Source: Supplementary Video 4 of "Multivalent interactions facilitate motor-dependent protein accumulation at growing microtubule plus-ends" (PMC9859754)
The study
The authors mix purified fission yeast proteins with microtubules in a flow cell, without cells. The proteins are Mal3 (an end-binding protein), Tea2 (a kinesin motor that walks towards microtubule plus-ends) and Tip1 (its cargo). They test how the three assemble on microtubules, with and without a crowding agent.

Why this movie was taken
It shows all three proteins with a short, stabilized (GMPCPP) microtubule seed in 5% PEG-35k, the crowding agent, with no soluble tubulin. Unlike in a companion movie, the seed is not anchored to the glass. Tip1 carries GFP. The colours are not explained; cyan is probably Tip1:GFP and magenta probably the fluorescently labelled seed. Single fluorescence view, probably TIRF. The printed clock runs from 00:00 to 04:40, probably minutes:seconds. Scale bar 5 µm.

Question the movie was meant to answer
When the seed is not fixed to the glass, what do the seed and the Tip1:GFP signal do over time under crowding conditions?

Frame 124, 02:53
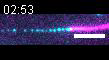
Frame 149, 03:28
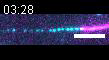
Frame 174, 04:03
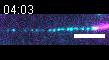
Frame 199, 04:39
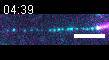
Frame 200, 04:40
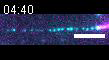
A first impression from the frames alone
A glass-held Tip1 patch forms under the seed, grows, and becomes the next trail focus. Seen: from about 02:57 a Tip1 patch keeps its place on the glass while the seed slides over it. It brightens (clear as a separate spot at 03:44-03:51), merges with the end signal around 03:59-04:03, and a focus separates at that site by about 04:15. Other Tip1 patches run toward the trailing end, so this is a different population. Inference: some foci are nucleated on the surface beneath the lattice and fed by Tip1 arriving along it, so deposition sites can be set before the end arrives. The patch may also hold Tea2 that pushes the seed.

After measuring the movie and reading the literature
A glass-held protein patch grows under gliding microtubule
In one movie of a microtubule sliding over glass, a spot of the cargo protein Tip1 appeared under the filament, stayed fixed to the glass and grew for nearly a minute, and one left-behind droplet later stood close to its site, but this was so for only 1 of 13 droplets that could be tested.

In this movie a stabilised microtubule glides over glass on stuck motors, and Tip1, carried to its plus-end, is left behind as a row of droplets. The first reader saw a Tip1 patch under the filament that kept its place on the glass, grew, and became the next droplet. That is one patch, under one seed, in one movie.

The patch is real. A vertical track stands at x = 93.6 from frame 125 on, drifting 0.02 px per frame while the trailing end approaches at 0.46. Green at the site rises from 129 to 196, unevenly at first. The glass there was dark before the filament arrived, although a weaker bump came and went twenty frames earlier. Block-coded colour has an edge at x = 95/96 and sharpens the patch's border, but brightness alone shows the same spot. Averaged red shows no matching peak, which speaks against a mere optical effect, though much of the red is clipped.

The last step is less secure. Patch and end signal merge at frames 165-179 and cannot be told apart; they then split into a focus at 92.6 and the end at 97. A random point lies as near to a focus 42% of the time. That the focus is made of the patch is inferred.

The wider inference, that droplet sites are set in advance, fails as a rule. Of 13 testable foci only this one had a precursor; the same test finds artificial patches of similar strength at 11 of 12 or 12 of 12 other sites, but would miss weaker ones. Feeding by lattice traffic is plausible from the streaks, but Tea2 and Mal3 are not imaged, and the seed slowed only when its end was at or just past the patch. No other opened movie has a gliding seed, so repetition is untested.

The paper describes gliding and droplet shedding and likens it to Plateau-Rayleigh break-up; its figure is a single still. Extended Data Fig. 1c already shows Mal3 as separate beads on such seeds and on glass under the crowding agent, so discrete assemblies here are not new. A reviewer asked whether droplets exist on the microtubule before they fall off; the reply cites another video. This patch is one possible example. What is left as new is a growing patch that the glass holds while the filament slides over it, most simply a surface-stuck cluster acting as an obstacle. Gliding movies with labelled Tea2 and many seeds would show whether such sites matter.

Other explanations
(a) A ready-made droplet, aggregate or motor cluster landed from solution or was trapped, and grew as an ordinary obstacle jam; about 30%, hard to separate from the favoured reading. For: Tip1 stuck to glass without a seed (top spot, green 56 to 106); droplets lie on bare glass in Extended Data Fig. 1c; sudden onset. Against: growth over 40 frames and dark glass before. (b) Optical: the path bends at x about 92-96, so the lattice may lie nearer the glass. For: same place. Against: the bend is there from frame 61-91; averaged red has no peak at x 92-95 (176 vs 173 and 185 beside it at frames 154-163; 179 vs 189 and 169 at frames 127-140) while green does at frames 127-152, but 34-60% of crest red pixels are clipped; about 7%. (c) Compression edge at 95/96: adds a colour step, does not explain luma growth; about 3%. (d) For the last link only: the focus at 92.6 was shed by the end in the usual way and its closeness to the patch is chance; about 35%.

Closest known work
Nearest, opened: PMC9859754 (source). Same: gliding seed, plus-end droplet trails, and Mal3 beads on seeds and glass under PEG (Extended Data Fig. 1c). Differs: no patch that is fixed to the glass while a seed slides over it and grows. PMC6610617 (opened, passages): GFP-kinesin-1 on lipid bilayers builds up under stationary microtubules without ATP and leaves with ATP; no condensate or deposition. PMC9859758 (opened, passages): Kar9 +TIP body as a condensate; no gliding in the passages read. PMC11782662 (opened, passages): Bik1 condensates; no gliding found. PMC6510761 and PMC6959270: search summaries only. Left as new: one glass-held, growing Tip1 patch under a gliding seed. Motor jams at obstacles are established knowledge.

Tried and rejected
First kymographs used wrong rows including the scale bar; redone with rows 25-32. Rejected: patch moves with the lattice; already visible on bare glass; pure block artefact. Came out negative: precursors at other foci, 12 of 13 without one. Weak test: profile correlation, because it did not respond to the patch. Pushing or pinning by the patch: the seed moved at 57-59 nm/s at frames 151-170 and about 0 only by frames 191-200, end at x about 96, at or just past the patch; no claim made. Patch mass and focus mass not compared, because green is clipped or compressed.

